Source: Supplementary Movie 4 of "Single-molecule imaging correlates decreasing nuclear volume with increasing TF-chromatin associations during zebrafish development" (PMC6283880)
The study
The authors adapt reflected light-sheet microscopy, which lights a plane about 3 µm thick, to live zebrafish embryos. They use it to study how two transcription factors, TBP and Sox19b, interact with chromatin between the 64-cell and oblong stages, a period that includes the onset of zygotic transcription.

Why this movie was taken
It is one of four example recordings of the imaging method (each factor at the 64-cell and oblong stages). This one shows the periphery of an oblong-stage embryo injected at the 1-cell stage with mRNA for zebrafish Sox19b fused to mEos2, a fluorescent protein photoswitched with 405 nm light and excited at 561 nm. Single panel, greyscale mEos2 fluorescence. The drawn white lines mark the outline of the nucleus (closed line) and the surface of the animal cap (open line). Integration time 50 ms, stated frame rate 10 per second, 50 frames; no clock is printed. Scale bar 10 µm.

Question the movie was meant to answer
What mEos2-Sox19b signal can be detected in this plane, where is it relative to the outlined nucleus, and how does it change from frame to frame?

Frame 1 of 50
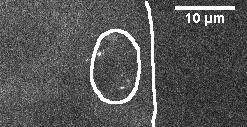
This is the nucleus of a blastomere at the edge of an oblong-stage embryo, lying about 2 µm beneath the animal cap surface. Cells at this stage are in the period when the zygotic genome switches on. Sox19b, a maternally supplied SoxB1 factor, is known from other work to help open chromatin and prime genes for this activation, as do Pou5f3 and Nanog (PMC6986763). The HMG domain of Sox proteins docks in the DNA minor groove and bends the helix (PMC8198692). Between binding events the protein diffuses through the nucleoplasm, and the experiment probes how it divides its time between these states. Only photoswitched mEos2-Sox19b is detected, so most of the Sox19b, including all the untagged endogenous protein, stays unseen.

Now the nucleus holds a few detectable molecules: a compact spot just inside its deep-facing border, and another toward the opposite end with a fainter neighbour about 1.5 µm away. Its relative Sox2, diffusing freely at about 1.5 µm² per second in mouse stem cells (PMC4381973), would typically move about half a micrometre during a 50 ms exposure and blur its signal. The compact spots are therefore probably molecules held on chromatin, though one frame cannot show how long they stay. A weak spot in the cytoplasm just outside the nucleus could be a slow molecule, autofluorescence or noise. The hazy cytoplasmic signal, above that outside the embryo, probably combines out-of-focus or moving mEos2-Sox19b with autofluorescence.

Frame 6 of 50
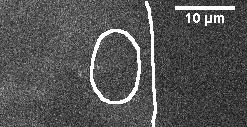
Individual mEos2-Sox19b molecules are staying in place only briefly, as expected if many contacts with chromatin are short while the protein searches for sites. Over this half-second, the molecule just inside the deep-facing border holds its place to about 0.1 µm for two successive frames, which strengthens the case for binding, then vanishes by the third. The compact spot at the opposite end is much dimmer in the second frame but still in place. It is near background in frame 3 and weakly detectable there again in frame 4, before it is lost. One bound Sox19b molecule that blinks or drifts partly out of focus could do this, or a second one may bind at the same place. Release, bleaching, blinking or leaving the thin plane could each end a signal.

In frame 4 new spots also appear near both the deep and surface-facing borders, and both are lost in the next frame. A weak signal now sits back at the deep site, within about 0.1 µm, possibly the same molecule after a blink, another binding there, or noise.

Blurred patches in the cytoplasm, some beside the nucleus, shift or fade between frames, probably moving Sox19b; no nuclear entry can be followed.

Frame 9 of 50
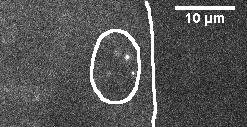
Sox19b is binding repeatedly and briefly at scattered places in this nucleus, with contacts ending in one area while others appear elsewhere. In frame 7 two molecules appear along the deep-facing border and hold their places into frame 8, then both are lost by frame 9. They look broader than the compact spots, so they may be bound slightly out of focus or moving within a small region. A third signal, near one end of the nucleus, lasts a single frame.

Beside the surface-facing border, a faint spot in frame 8 is brighter and sharper at the same position in frame 9, as if a molecule bound partway through the exposure or settled into focus. The brightest spot now lies about 1.3 µm from a faint one in frame 8, so it could be that molecule after moving and rebinding. A blurred signal lies closer to the faint one's old place, about 0.7 µm away, and is an equally good candidate for the same, now mobile, molecule. Other blurred nuclear signals are probably also mobile Sox19b. Most of these contacts could be nonspecific sampling of DNA; the frames cannot identify target sites.

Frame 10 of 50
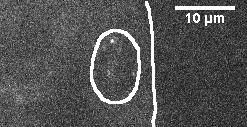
Sox19b keeps switching between chromatin and the nucleoplasm, and its visible contacts last from one frame to a few. The brightest molecule of frame 9 is gone 0.1 s later, so this contact, if it was one, was too brief to confirm as binding. A new compact spot appears near one end of the nucleus, almost 4 µm away. That is a long way for one Sox19b molecule to diffuse in 0.1 s, so this is more likely a different molecule. It could be the blurred one that lay about 2 µm away in frame 9, now caught by chromatin.

The molecule beside the surface-facing border is still in place but dimmer, its third frame there. It was probably bound for about 0.2 s and may have left partway through this exposure, though blinking or drifting out of focus would look similar. A weak, broad signal deeper in the nucleus also keeps its position, perhaps a bound molecule out of focus.

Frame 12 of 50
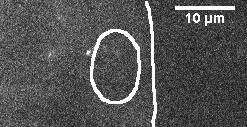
Sox19b's visible contacts in this nucleus have all ended for now. The compact molecule seen near one end in frame 10 leaves only a dim remnant in frame 11, within about 0.1 µm of its old place, so it may have been held by chromatin for about 0.1 s before it was released, bleached or lost from focus. The molecule beside the surface-facing border is also lost, as is the broad signal deeper inside, and by frame 12 the nucleus holds almost nothing above background. With so few molecules photoswitched, such a gap says little about total Sox19b binding.

In the cytoplasm, a signal about 7 µm from the nucleus stays in nearly the same place through frames 11 and 12 while fading. A weak signal at the outlined deep-facing border in frame 11 is followed in frame 12 by a brighter, compact spot just outside it, about 0.3 µm farther out. This could be Sox19b held at or moving near the nuclear envelope, or bound just inside if the outline is slightly off; an autofluorescent granule is also possible. Sharp signals outside the nucleus warn that compactness alone does not prove chromatin binding.

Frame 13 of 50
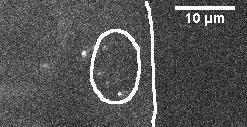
Sox19b contacts reappear in the nucleus after the brief gap. A compact spot now sits just inside one end, where frame 12 showed none, so a molecule has probably been slowed or held by chromatin there; one frame cannot show for how long. Several fainter, softer signals along the deep-facing side may be mobile or out-of-focus Sox19b, some close to noise.

The bright cytoplasmic signal beside the deep-facing border now lies about 0.7 µm farther from the nucleus, continuing the outward shift from frame 11 to 12. If it is one particle, this weakens the earlier suggestions of Sox19b held at the envelope or bound just inside. The step alone does not mark it as slow, because freely diffusing Sox2 would typically move about that far in 0.1 s in the nucleus (from its diffusion coefficient in PMC4381973). Its fairly compact shape during each exposure suggests something slower, perhaps Sox19b on a large complex or organelle, or an autofluorescent granule. Deeper in the cytoplasm, the fading signal is gone, and a blurred patch about 2 µm away could be that molecule moving or another one.

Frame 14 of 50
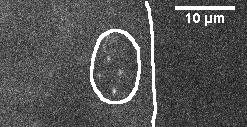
Sox19b is now detected at more places in the nucleus, but mostly as soft signals that suggest moving or out-of-focus molecules rather than firm binding. The compact spot near one end has gone from its place, and a dimmer, slightly drawn-out one lies about 1 µm away. If this is the same molecule, it was released and slowed again within 0.1 s, a plausible distance for a diffusing transcription factor; a different molecule is equally possible. Two more signals appear in the nuclear interior where frame 13 showed none. Only the faint signal by the deep-facing border stays within about 0.3 µm of its earlier place, so it may be weakly held there, though it is close to noise.

The bright cytoplasmic particle beside the nucleus is gone. Such abrupt loss fits a Sox19b molecule bleaching or leaving the plane better than a lasting autofluorescent granule. The nearest new nuclear signal is about 4 µm away, so import is not shown.

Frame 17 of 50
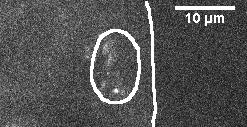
Sox19b is now spending more time in two nuclear regions, one showing repeated contacts and the other mostly slowed movement. The faint molecule by the deep-facing border brightens in frame 15 within about 0.2 µm of its earlier place, then vanishes. This third successive frame strengthens the case for a contact of about 0.2 s, rather than noise.

Near one end, a molecule stays within about 0.4 µm through frames 14 and 15. Frame 16 shows only a weak signal about 1.3 µm away, close to where the compact spot of frame 13 sat, then a bright, compact one appears within 0.3–0.7 µm of the place held in frames 14 and 15. The same molecule may have left and rebound, or blinked, but other Sox19b molecules binding nearby are equally possible.

Toward the other end, a broad patch sharpens in frame 16 and then spreads again, probably Sox19b briefly slowed by chromatin; motion in depth or several overlapping molecules could look similar.

Outside the deep-facing border, a blurred signal appears in frame 15 about 0.6 µm from where the bright particle of frame 13 lay. It could be that particle back after leaving the focal plane or blinking, so its absence from frame 14 says less about bleaching than it seemed. It is lost from that place by frame 16, and a weaker signal follows in frame 17, without a traceable entry.

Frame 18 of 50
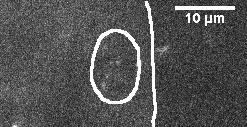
Sox19b's most conspicuous contact in this nucleus has ended. The bright molecule near one end is gone 0.1 s after it appeared, so this contact, whether a rebinding or a new arrival, was too short to confirm as binding. The broad signal toward the other end has also largely dispersed. A weak pair of signals about 1 µm apart now lies nearer the nuclear centre, perhaps Sox19b from that patch moving through the nucleoplasm, or different molecules. Only a soft signal by the deep-facing border, first seen in frame 17, stays within about 0.2 µm, so a molecule may be loosely held there, though it is faint.

Deeper in the embryo, a weak signal of frame 17 becomes bright about 15 µm from the nucleus, in cytoplasm or another cell; without a membrane marker its location is unclear. It is cut by the edge of the recorded field, so its shape cannot be judged. A faint, drawn-out signal also appears 1–3 µm outside the marked animal cap surface, where Sox19b has no chromatin to bind. It is probably a fluorescent particle moving in the surrounding fluid, another reminder that not every signal is chromatin-bound Sox19b.

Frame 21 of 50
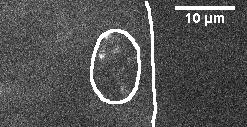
Sox19b contacts are now more frequent along the deep-facing side of the nucleus, though the brightest molecule looks intermittently slowed rather than firmly held. Its signal appears in frame 20 with a faint tail toward a weaker spot from frame 19, about 1.2 µm away. One molecule may have moved and been caught during the exposure, or two may lie close together. By frame 21 the bright signal sits about 0.6 µm nearer the border. Chromatin usually carries a bound protein only about 0.1 µm in that time, so release and quick rebinding, slowed diffusion or a second molecule fit better than one stable contact.

The soft signals toward the other end keep nearly the same places from frame 18 to 19, supporting a brief hold there. For one of them frame 19 is the third successive frame within about 0.2 µm, so that Sox19b was probably held for about 0.2 s; both then fade. Frame 21 adds a signal at the nuclear border near the first end and two blurrier ones inside, probably different, partly mobile molecules.

The signals outside the embryo and far from the nucleus are lost from their places by frame 19, so neither was a lasting structure in this plane.

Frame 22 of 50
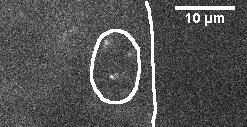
Sox19b molecules have let go of, or been lost from, every place they occupied 0.1 s ago, and other contacts appear across the nucleus. The bright molecule by the deep-facing border is gone, so its hold at that last position was too short to confirm as binding. That fits the earlier reading of intermittent slowing rather than one stable contact.

The brightest molecule now lies in the nuclear interior, almost 4 µm away, and is therefore probably a different one. Its compact head with a fainter extension of about 0.8 µm suggests Sox19b diffusing and then being caught by chromatin, or the reverse, within a single exposure; two close molecules would look similar.

A soft signal near the first end lies about 1.2 µm from the one at the border in frame 21, a distance a mobile Sox19b could cover. A small, weak spot toward the surface-facing side may be another brief contact.

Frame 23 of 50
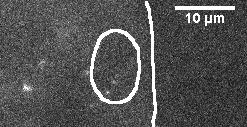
Sox19b's contacts in this nucleus have again been lost from their previous places, and the strongest signal is now outside it. The bright interior molecule of frame 22 is gone from its position, and a weaker, softer spot lies about 0.9 µm away. If this is the same molecule, it was released and slowed again, a short trip for a mobile Sox19b; a second molecule is equally possible. Another small, sharp spot appears near the opposite end from frame 22's soft signal, perhaps a new brief contact.

About 11 µm deeper than the nucleus, a bright patch about 1 µm wide appears where frame 22 showed nothing. Its ragged breadth suggests a molecule moving during the exposure, several together, or a drifting fluorescent particle, in this cell's cytoplasm or a neighbouring cell. A fainter, drawn-out signal about 5 µm from it is probably another mobile molecule. The weak spot just outside the deep-facing border could be Sox19b near the envelope, but no import is shown.

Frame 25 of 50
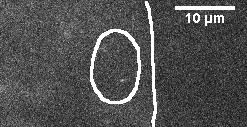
Sox19b is held briefly at one place in the nuclear interior, and then the strongest contact appears about 1.5 µm away, nearer the surface-facing side. The soft signal of frame 23 keeps its position to within about 0.2 µm and sharpens in frame 24, so that molecule was probably bound to or slowed by chromatin for about 0.1 s, and then it is lost. In frame 24 a faint, drawn-out signal already lies beside it, close to where the compact spot of frame 25 forms. This fits a second, mobile Sox19b being caught there, though one molecule moving between the two places during the exposure cannot be excluded. The small spot near the nuclear end lasts only one frame.

In the deep cytoplasm, the bright patch gives way to a weak, broader haze nearby in frame 24 and has almost gone by frame 25. Mobile material spreading or leaving the plane would explain this better than a fixed structure. The spot outside the deep-facing border is also lost, without a traceable entry.

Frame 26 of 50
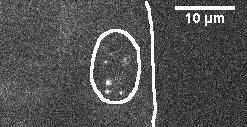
Sox19b is suddenly detected at several places in this nucleus at once. Four compact signals appear where frame 25 showed none: three near one end and one on the deep-facing side. Unrelated arrivals and switching events are enough to explain this, since about as many new nuclear signals also appeared at once in frames 4 and 13. Extra photoswitching of mEos2 between exposures is another possibility, but the frames do not mark a 405 nm pulse, and the cytoplasm shows no matching rise in compact signals. The brightest signal is also broad, so it may be two overlapping molecules. One of the three near the end lies within about 0.2 µm of the small spot of frame 23, so that site has been visited again or its molecule had blinked.

The contact of frame 25 is lost, and the nearest new signals lie about 2 µm away, a long but possible trip for a mobile Sox19b. A diffuse patch over 1 µm wide near the surface-facing side probably comes from a moving or out-of-focus molecule.

That the compact signals are confined to the nucleus fits Sox19b being concentrated or slowed there.

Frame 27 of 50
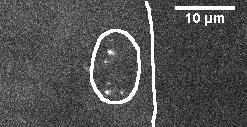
Sox19b is now held at several places at once, the clearest sign of simultaneous chromatin binding so far. All four compact signals of frame 26 remain within about 0.2 µm of their positions 0.1 s later, close to what chromatin motion and localisation error would allow and far less than free diffusion. Whether these molecules were already bound before they became visible, or arrived and stayed, cannot be told.

The formerly brightest site has only a faint remnant, so its molecule may have left or bleached early in this exposure, or one of two overlapping molecules was lost. The two molecules nearest the nuclear end persist, the one closer to the deep-facing side at nearly unchanged brightness and the other somewhat dimmer.

Toward the other end, a new bright signal with a short extension lies about 0.3 µm from a faint spot in frame 26. It may be Sox19b caught by chromatin during the exposure, or two neighbouring molecules. The diffuse patch is gone, as expected for a mobile or out-of-focus molecule; almost 3 µm separates it from this new signal, so a link is unlikely.

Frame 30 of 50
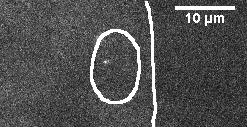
Sox19b is now showing its longest contacts in this nucleus so far. The two molecules nearest one end, present since frame 26, stay within about 0.3 µm through frame 29, so each was probably bound to chromatin for about 0.3 s. Both are then lost in the same 0.1 s. Being about 2.3 µm apart, they probably released or bleached independently, though a small shift in depth could have removed both.

The molecule on the deep-facing side, about 2 µm inside the border, fades almost to background in frame 28, then returns at the same place in frames 29 and 30. Immobilised mEos2 blinks off for about 0.1 s on average (PMC3144238), so one molecule that stayed bound for about 0.4 s is the simplest reading; a second Sox19b binding at the same spot is possible. Its short extension in frame 30 may be a neighbouring mobile molecule.

The bright molecule toward the other end lasts only frame 27, leaving its binding unconfirmed. Such a mixture suggests contacts of unequal length, but even the longest are shorter than the mean of about 0.7 s reported for nonspecific Sox2 contacts in mouse stem cells (PMC4381973). Nothing here marks specific binding, and bleaching makes these durations minimum estimates.

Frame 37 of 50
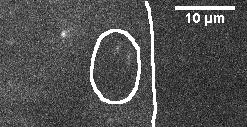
Sox19b returns to brief, sparse contacts after its run of longer ones. The molecule on the deep-facing side is lost in frame 31, so its hold, probably about 0.4 s, is over. The nucleus then looks empty, as expected if the earlier photoswitched molecules have largely bleached or left the plane. A blurred patch inside the deep-facing border in frame 32 is probably mobile or out-of-focus Sox19b. In frame 34 another lies across the outline nearer one end, with signal on both sides. It could be Sox19b moving at the nuclear envelope or an out-of-focus molecule on either side; it lasts one frame and shows no direction of crossing.

In frame 33 a compact molecule appears in the interior, and weaker signals return within roughly 0.8 µm of that place in frames 35 and 37, but not in 36. Repeated slowing of Sox19b in one region, blinking, or different molecules could explain this. A bright contact at the opposite end is confined to frame 35, and a drawn-out signal in frame 37 suggests diffusion.

About 6 µm outside the nucleus, a signal stays within about 0.2 µm through frames 36 and 37, perhaps Sox19b on a large structure or an autofluorescent granule. Two-frame persistence therefore does not by itself prove chromatin binding.

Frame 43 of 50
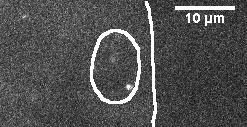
Sox19b passes through another cluster of brief contacts, then a near-empty gap, before one molecule stands out near the surface-facing border. The two molecules appearing in frame 38 have counterparts about 0.65 and 0.9 µm away in frame 39, the farther one blurred. That is more than bound chromatin usually moves, so slowed diffusion, rebinding or different molecules fit better than stable binding. A third molecule, in frame 39, may likewise have shifted about 0.9 µm by frame 40.

By frame 41 the nucleus is almost dark. A faint haze in frames 41 and 42 then lies within roughly 0.5 µm of where the bright, compact molecule forms in frame 43, perhaps Sox19b captured there or moving into focus; a new arrival is also possible. A softer interior signal suggests mobile Sox19b.

The cytoplasmic signal of frame 37 persists, shifting slightly and dimming, until frame 39, then disappears, which makes a lasting granule less likely. A second one, over 10 µm deeper than the nucleus, holds its place within about 0.1 µm through frames 38 and 39, as still as any nuclear contact although far from this nucleus. Fluorescence 2–3 µm outside the embryo in frames 39–41 is probably a drifting particle.

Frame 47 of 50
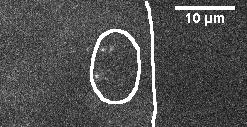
Sox19b goes through another round of short contacts, one of which lasts long enough to support chromatin binding. The bright molecule beside the surface-facing border is lost by frame 44, so its earlier capture remains unconfirmed. A weak spot about 1.3 µm away could be the same Sox19b on the move, or another molecule. In frame 45 a compact molecule appears near that border and stays within about 0.1 µm in frame 46, as expected for Sox19b carried by slowly moving chromatin. It is dimmer in frame 46 and gone in frame 47, through release, bleaching or drift out of the plane.

Near one end, a faint, spread signal in frame 45 gives way to a bright, compact one about 0.5 µm away, perhaps mobile Sox19b caught by chromatin, but it too is gone in the next frame.

By frame 47, weaker contacts lie along the deep-facing side. The closest of them is over 3 µm from the lost molecules, so these are probably different Sox19b molecules. The softer ones may still be moving.

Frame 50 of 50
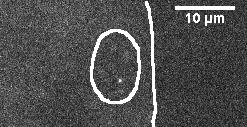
Sox19b makes one more contact long enough to suggest chromatin binding, and another begins as the recording ends. Near one end of the nucleus, a weak spot in frame 48 is brighter and sharper in frame 49, within about 0.1 µm. One molecule was probably held there for at least 0.1 s, perhaps binding or coming into focus partway through the first exposure.

In frame 50 only a faint, spread signal remains there, and the brightest molecule lies about 1.8 µm away. A mobile Sox19b could have been released and caught again, but the remnant at the old site slightly favours a second molecule. The recording ends before its binding can be confirmed.

The compact contacts along the deep-facing side are lost by frame 48. The softer one beside them persists faintly within about 0.2 µm, so it may have been loosely held rather than freely moving. Over these 5 s, Sox19b mostly makes brief contacts, with a few lasting 0.2–0.4 s; bleaching and blinking prevent reading these as true binding times.

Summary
Sox19b, a maternal SoxB1 factor, helps open chromatin and prime zygotic genes in early zebrafish embryos, as known from other work (PMC6986763). It searches a blastomere nucleus by diffusing and repeatedly contacting chromatin. Only the photoswitched mEos2-Sox19b in a thin plane is seen here, so a handful of molecules stands in for a much larger pool. From 0 to 2.4 s, most nuclear contacts lasted one or two frames at scattered sites, a few lasted three, and the nucleus was nearly empty at about 1.1 s. At 2.5 s four compact signals appeared together, a number that random arrival and switching can explain, and all kept their places to 2.6 s. Two stayed until 2.8 s, and one on the deep-facing side was last seen at 2.9 s after a dim frame that fits a blink of mEos2. These are the best candidates for chromatin binding. From 3.0 s contacts were again sparse and brief, and one new molecule appeared at 4.9 s. Blurred or drawn-out signals were probably mobile Sox19b. Release, bleaching, blinking and motion in depth can all end a signal, and the diffuse fluorescence of the embryo falls slowly throughout, as bleaching would cause.

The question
The movie answers this partly. It shows a few mEos2-Sox19b signals in most frames, the majority of the compact ones inside the nuclear outline (frames 1, 22, 27 and 50), over a hazy cytoplasm. Per unit area, clear signals are about ten times more frequent in the nucleus than in the surrounding embryo. Occasional signals lie in the cytoplasm, such as the bright one beside the nucleus in frames 12 and 13, and a few lie outside the embryo (frames 18 and 39–41). Roughly three quarters of the nuclear signals last a single frame, but frames 26–30 show several holding position for 0.3–0.4 s, which supports binding. Even these are shorter than the mean of about 0.7 s reported for nonspecific Sox2 contacts in mouse stem cells, and far below the 12 s of specific ones (PMC4381973), so they do not show specific binding. The movie cannot give true residence times, the bound fraction, target sites or nuclear import, and steady cytoplasmic signals show that immobility alone does not prove chromatin binding.

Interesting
Sox19b contacts recur near the same places, for example near one nuclear end (frames 23 and 26–29) and in one interior region (frames 33–37). Returns to within 0.25 µm after at least two dark frames are about twice as common as for randomly placed signals. Accessible chromatin might recapture molecules locally, but confidence is low to moderate: blinking, missed detections and one short recording could produce the excess. Longer recordings with a chromatin label and a DNA-binding mutant would test this.

Some Sox19b signals seem to move 0.6–1.2 µm between appearances (frames 20–21 and 38–40), possibly hopping between nearby sites. Confidence is low to moderate, because such steps are ordinary for freely diffusing Sox protein over 0.1 s and separate molecules fit too. Faster imaging with sparser photoswitching and brighter dyes could link the steps.

Compact cytoplasmic signals stay put or move slowly for 0.1–0.3 s (frames 12–13 and 36–39), perhaps Sox19b on a large complex or organelle. Confidence is low, since autofluorescence is not excluded. Uninjected embryos, mEos2 alone and organelle markers would test it.

